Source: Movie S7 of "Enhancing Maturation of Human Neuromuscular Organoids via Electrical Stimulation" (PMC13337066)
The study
The authors grow 3D neuromuscular organoids (NMOs), containing spinal cord neurons and skeletal muscle, from human induced pluripotent stem cells. They apply electrical pulse stimulation (EPS) as training at different ages and test what it does to the organoids.

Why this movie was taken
It belongs to a set filming organoids of different ages and training histories while they receive electrical pulses. The printed label reads "Day 60 Late-stage EPS-NMO". Late-stage means trained from day 50 to day 60, 30 min every other day (bipolar pulses, 0.5 Hz, 10 V, 10 ms). During filming the listed pulses are 10 V, 10 ms, 1 Hz. The line is probably WTC-11 with GFP-tagged titin, but the caption does not say. It appears to be transmitted-light imaging, with no fluorescent marker to read; the microscope for this movie is not stated. Single panel, two organoids in view, both cut off by the frame edge. Scale bar 1 mm. No clock is printed; the frame interval and exact pulse times are not given.

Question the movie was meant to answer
Do the organoids move or change shape while pulses are delivered, and if so where and with what timing?

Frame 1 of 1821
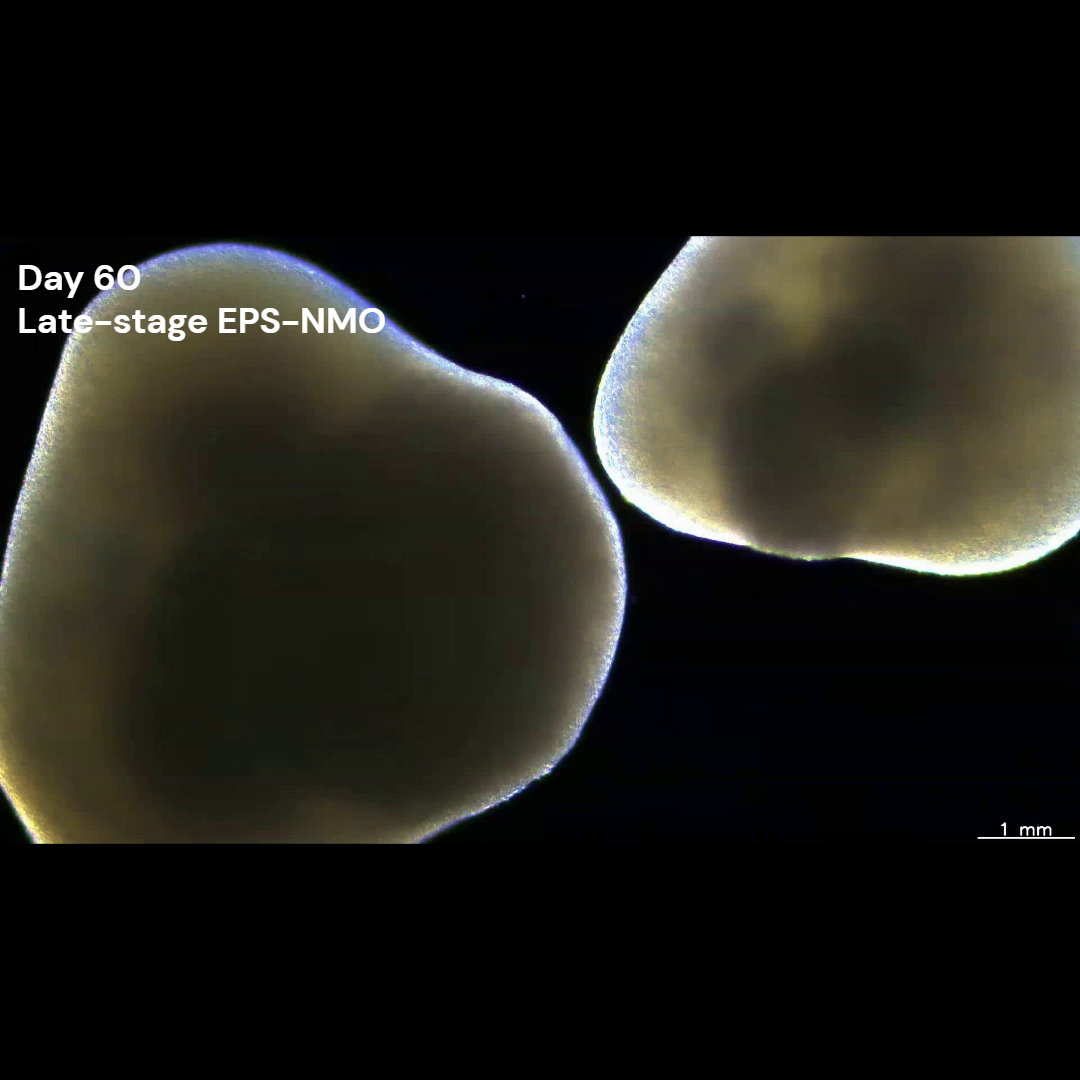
Each of these two organoids is a millimetre-scale human tissue in which spinal cord neurons and skeletal muscle have developed together. In NMOs generally, motor axons reach the muscle fibres and form neuromuscular junctions, where released acetylcholine depolarises the fibre. Calcium then leaves the sarcoplasmic reticulum and sarcomeres shorten. A 10 ms field pulse could enter this chain through the axons or by depolarising muscle membrane directly, and surface motion alone will not separate the two routes. At 1 Hz, mature fibres should have time to relax between twitches, so the test is whether tissue trained from day 50 to 60 moves once per pulse, and which regions move.

Both organoids have smooth, continuous margins with no visible fraying. The more fully visible one spans roughly 6 mm, and its dense interior passes little light while its thinner rim stays translucent. The neighbour is patchier, with an opaque mass reaching its free lower edge, where the outline dips slightly beside a rounded lobe. Opacity reports thickness and density, so I cannot assign these regions to muscle or neural tissue; tissue this thick probably also has a poorly oxygenated core. One frame cannot show whether the muscle is resting or contracted, so these outlines serve as the reference shape.

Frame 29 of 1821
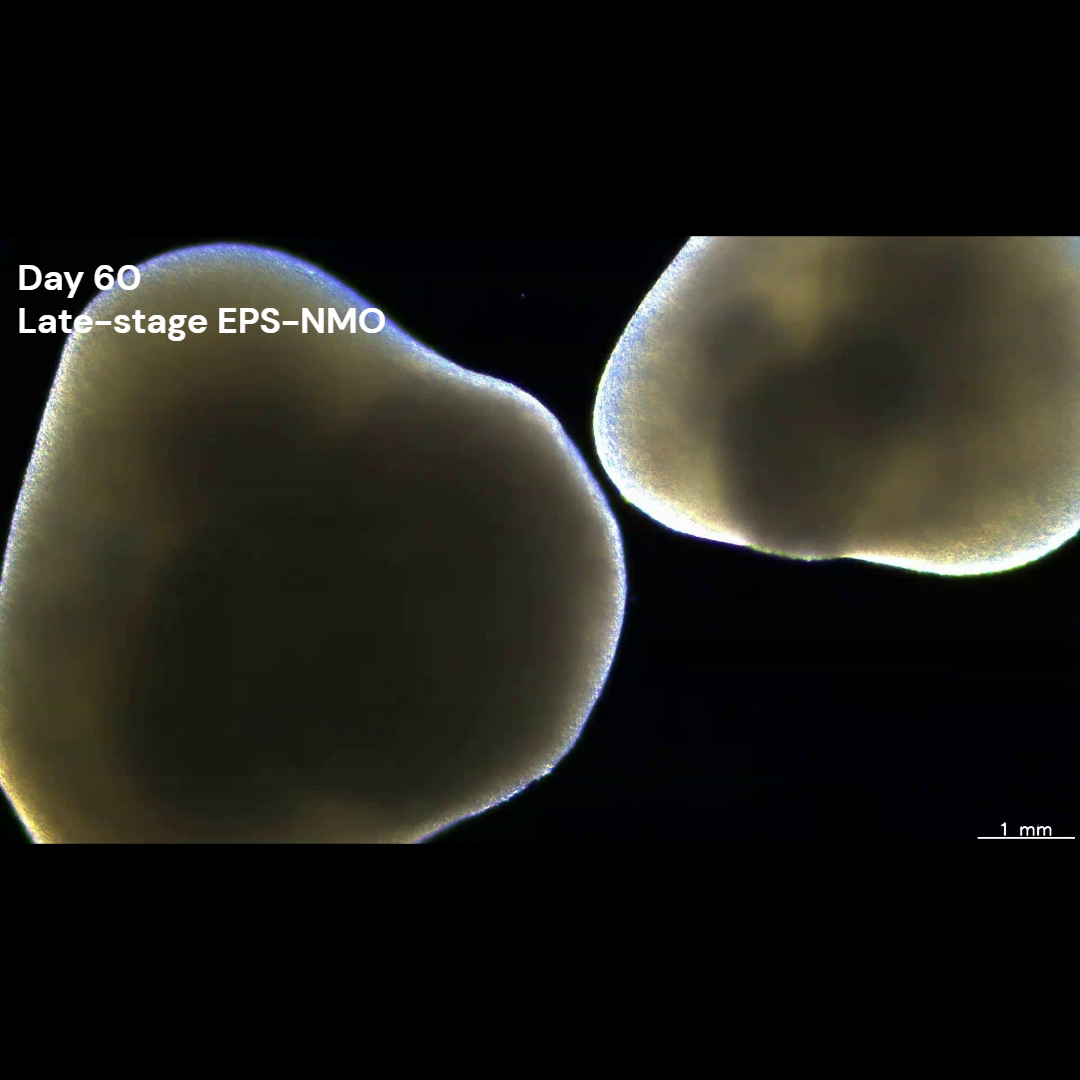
Neither organoid visibly contracts over this interval. Their margins, the narrow gap between them and the dip beside the neighbour's rounded lobe all hold their positions, and the dark masses inside do not shift against the translucent rim. Any shortening by the muscle is therefore too small, too deep or too brief to show here.

The muscle may simply be at rest because no pulse has arrived yet. If the film was recorded at ordinary video rate, this stretch would last about one second, roughly one stimulation cycle, but neither the frame rate nor the pulse times are given. I therefore cannot call this a failed response. Fibres could also be twitching in different directions, or pulling against stiff, non-contractile tissue, without moving the surface.

The stillness does give a useful baseline: the organoids are not drifting, so a later rapid, local displacement would be easier to attribute to muscle.

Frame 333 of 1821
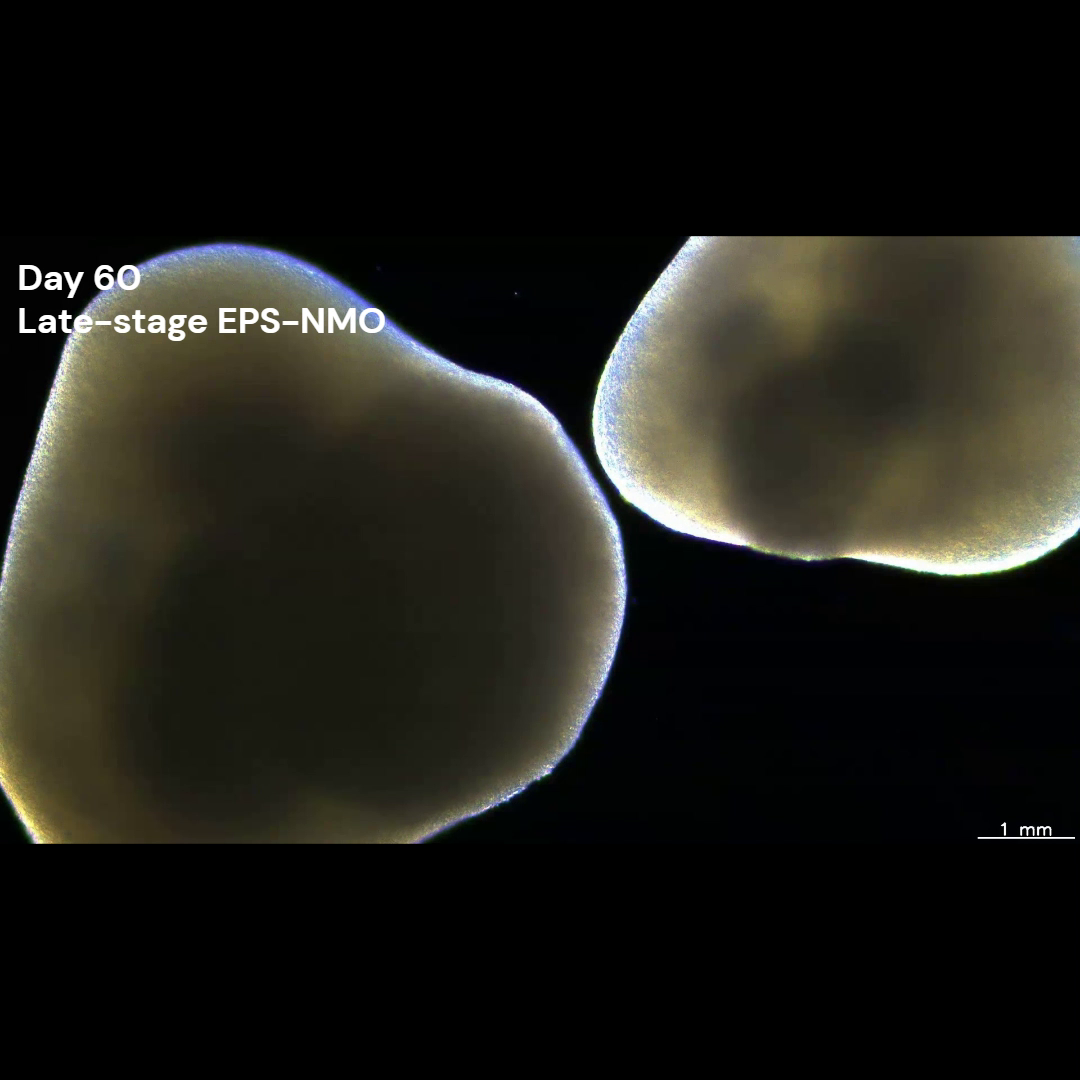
Neither organoid has visibly shortened, so its muscle has built up no lasting contracture and the tissue has not gradually changed shape. The facing margins still follow the same curves, the gap between them is nearly as wide as before, and the neighbour's dip and lobe stay put, apart from a slow creep of no more than about 10 µm. Throughout the interval the margins show no pull and recovery: their short-term movement stays within about 5 µm.

If the film runs near 30 frames per second, the whole interval covers about ten 1 Hz cycles. A surface twitch larger than that, lasting more than a few frames, is therefore unlikely anywhere along the visible outline. Spontaneous beating also seems absent here. Pulses may simply not have started. Fibres could also be activated but poorly aligned, or loaded by stiff neural tissue and matrix, so that their force scarcely moves the surface. The stillness cannot distinguish these from failed excitation or neuromuscular transmission.

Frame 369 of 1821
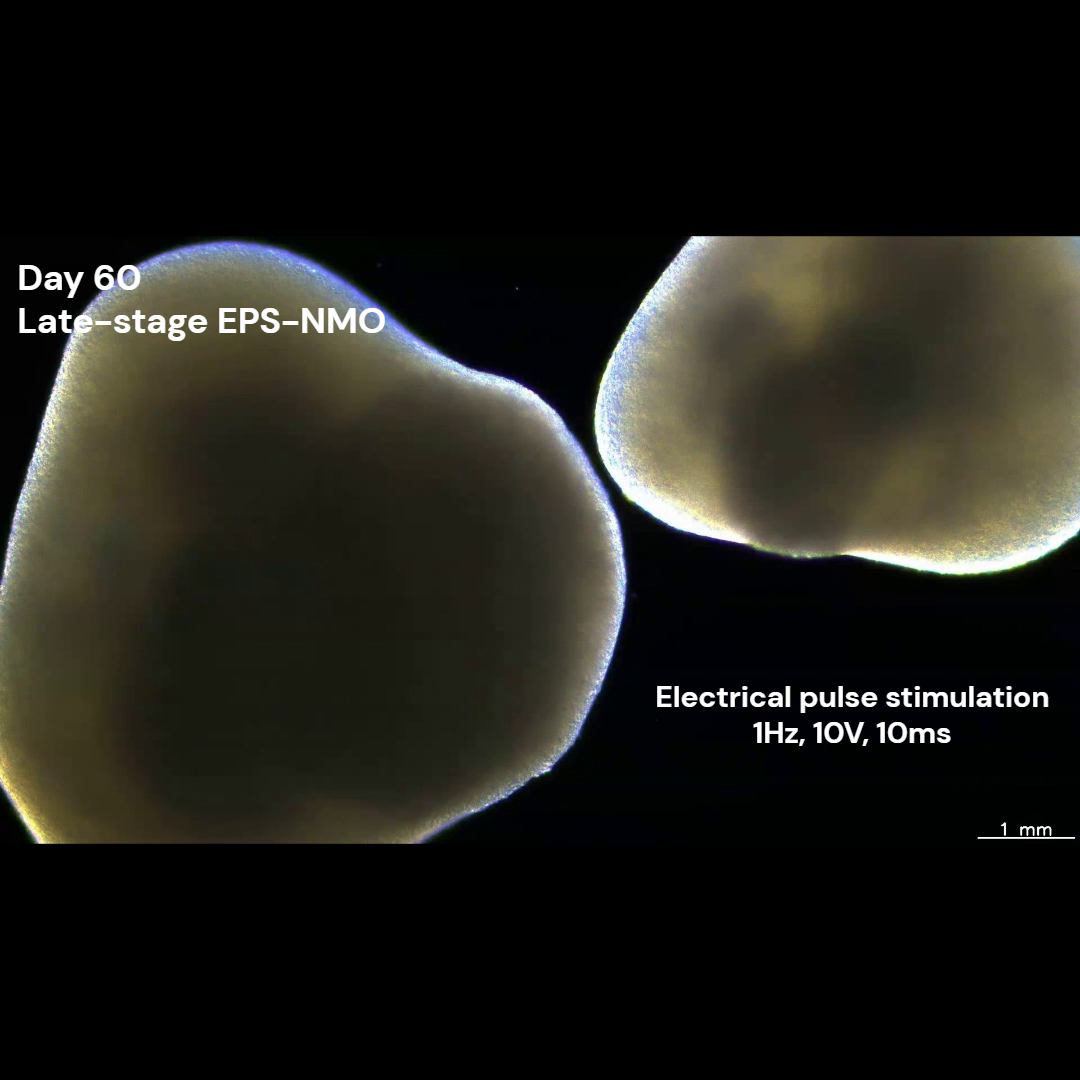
The muscle in both organoids probably answers its first pulse here, abruptly and strongly. The stimulation label appears just after frame 333, and between frames 337 and 341 both tissues jerk together, peaking by about 345-349. In the larger organoid the convex flank moves outward by about 25 µm, the slope along the gap by about 70 µm, and the far margin moves inward by about 35 µm. The neighbour's free lower edge draws inward by about 35 µm and its facing margin by about 20 µm, while the gap narrows by roughly a quarter. Such a fast start after a still baseline fits calcium release and sarcomere shortening on excitation.

Recovery is slower and incomplete. By 365 the flank has swung back past its starting line to about 25 µm inside it, the slope along the gap is still some 45 µm out, and the neighbour's lower edge has recovered about half. At 369 both begin to move again. The remaining displacement could be slow relaxation, residual tension or passive resettling.

Opposite margins of the larger organoid move the same way, so it shifts as a body as well as changing shape. The two organoids also lurch in a similar direction, so some shared push through the medium, or the larger organoid carrying the neighbour, may contribute. The earlier stillness was most likely an unstimulated baseline.

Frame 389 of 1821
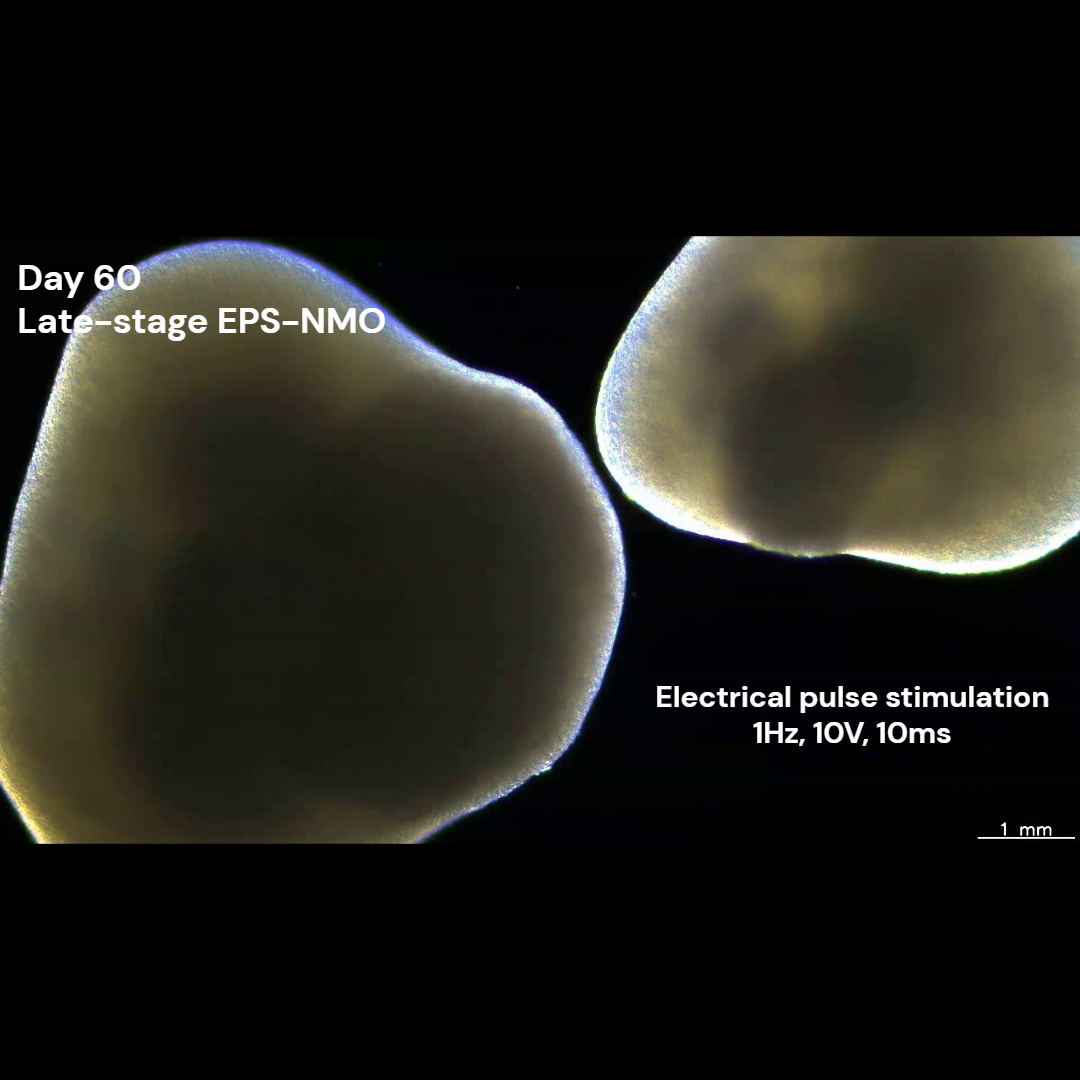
The muscle in both organoids probably responds a second time, about 30 frames after the first. The larger organoid's convex flank swings outward by roughly 30 µm, peaks near frame 373 and falls back by about 25 µm by 389. The neighbour's free lower edge draws inward by about 20 µm by 377 and has recovered about half of that by 389. Fast onset with slower recovery fits fibres shortening as calcium is released, then relaxing as the sarcoplasmic reticulum takes it back up.

The far margin of the larger organoid moves inward by about 15 µm as its flank moves out, then recovers. The organoid is therefore rocking or shifting as a body, with some change of shape, rather than bulging at one spot. The active muscle cannot be placed at the flank; it may lie elsewhere and push or rotate passive tissue. The neighbour also moves mostly as a body, so it may contract itself or be carried along.

A speck in the medium beside the flank moves and returns with it, either carried by displaced fluid or stuck to the tissue. If the film runs near 30 frames per second, the interval between the two responses matches 1 Hz, although one interval cannot prove coupling or distinguish nerve-driven from direct muscle activation.

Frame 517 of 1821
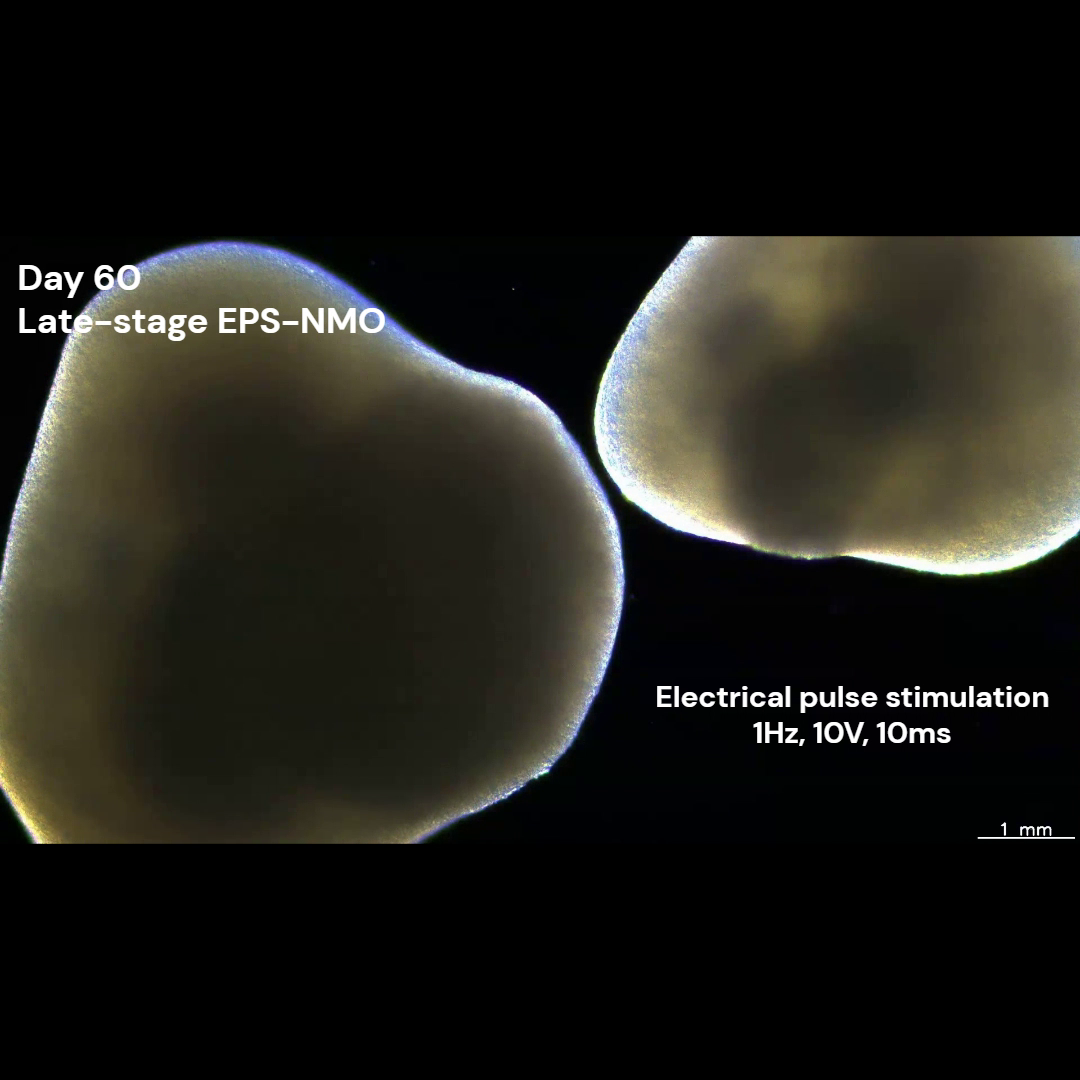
The muscle in both organoids keeps responding, about once every 30 frames, with onsets near 399, 429, 459 and 489 and another just starting at 517. In the best-resolved beat the larger organoid's convex flank moves outward by about 20 µm between 485 and 493, then eases back by roughly 30 µm by about 510. The far margin moves inward at the same time by about 10 µm, so the organoid again shifts as a body as well as deforming. The neighbour's free lower edge draws inward by about 15 µm by 493 and recovers by 517. If the film runs near 30 frames per second, this is one response per 1 Hz pulse in both tissues, although the pulses themselves cannot be seen.

The separate beats suggest that the fibres relax between activations, with calcium pumped back into the sarcoplasmic reticulum rather than building toward tetanus. The tissue has not regained its unstimulated shape, however. Between beats the flank rests about 30 µm inside its pre-pulse line, while the slope along the gap stays about 30 µm out and the neighbour's lower edge about 10 µm in. This could be residual tension or passive resettling. Nerve-driven and direct muscle activation remain indistinguishable.

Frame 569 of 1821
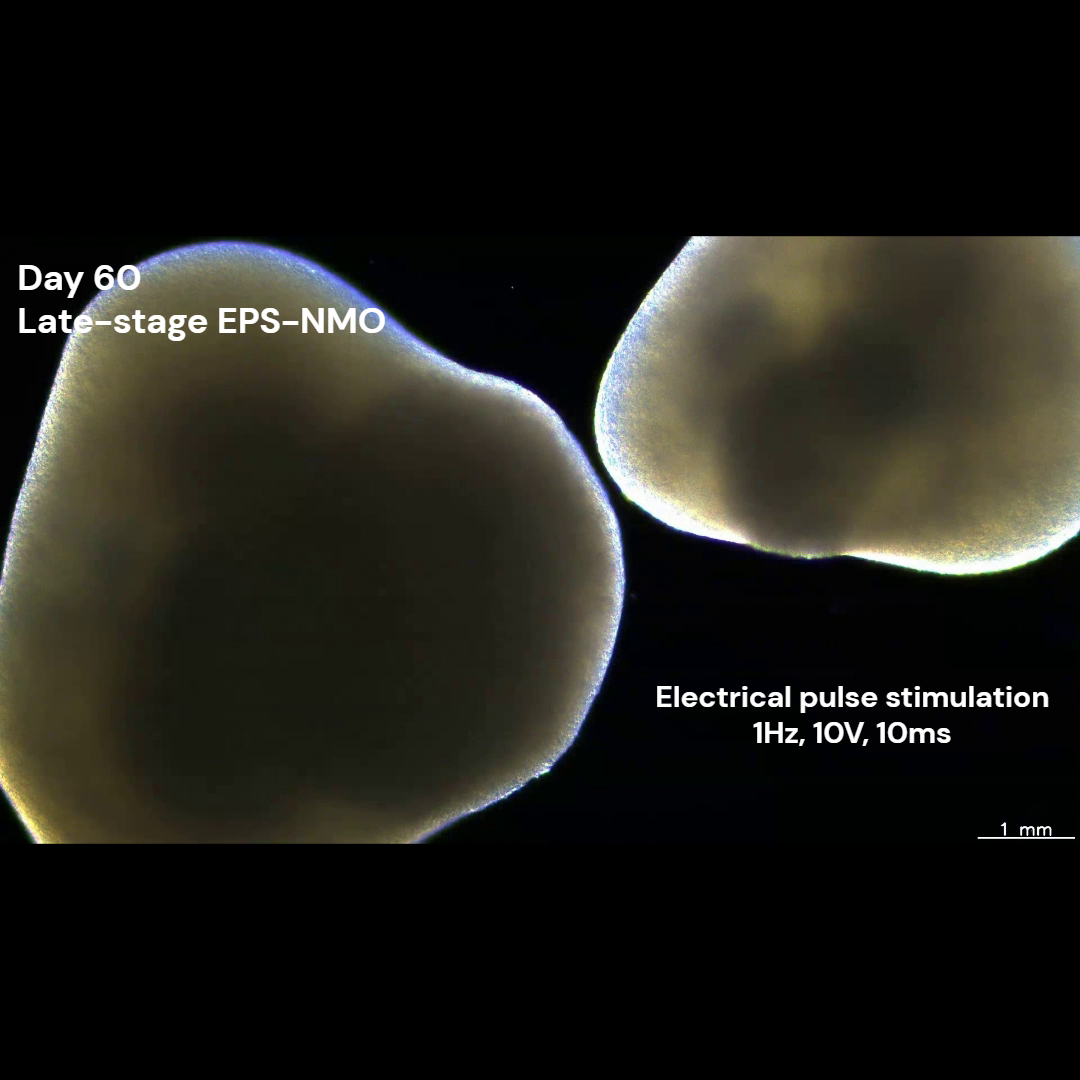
The muscle in both organoids responds twice more, near frames 519 and 549, with no obvious fatigue or build-up. In the second beat the larger organoid's convex flank moves outward by roughly 25 µm from 545 to 553, returns most of the way by 561 and is quiet to 569, while its far margin moves inward by about 15 µm and recovers. The neighbour's free lower edge draws inward by about 17 µm by 553 and has recovered most of that by 569.

The timing strengthens the case for pacing. Onsets near 489, 519 and 549 follow one another every 30 frames, which at ordinary video rate is 1 Hz. A response to every second pulse is therefore unlikely at that rate.

The flank returns faster than the neighbour's edge, which is still easing back some 20 frames after onset. The difference could come from muscle that relaxes more slowly or from softer, more heavily loaded tissue. The flank's resting line is still about 25 µm inside its pre-pulse position, so some residual tension or resettling persists even though calcium reuptake and cross-bridge release apparently separate the beats.

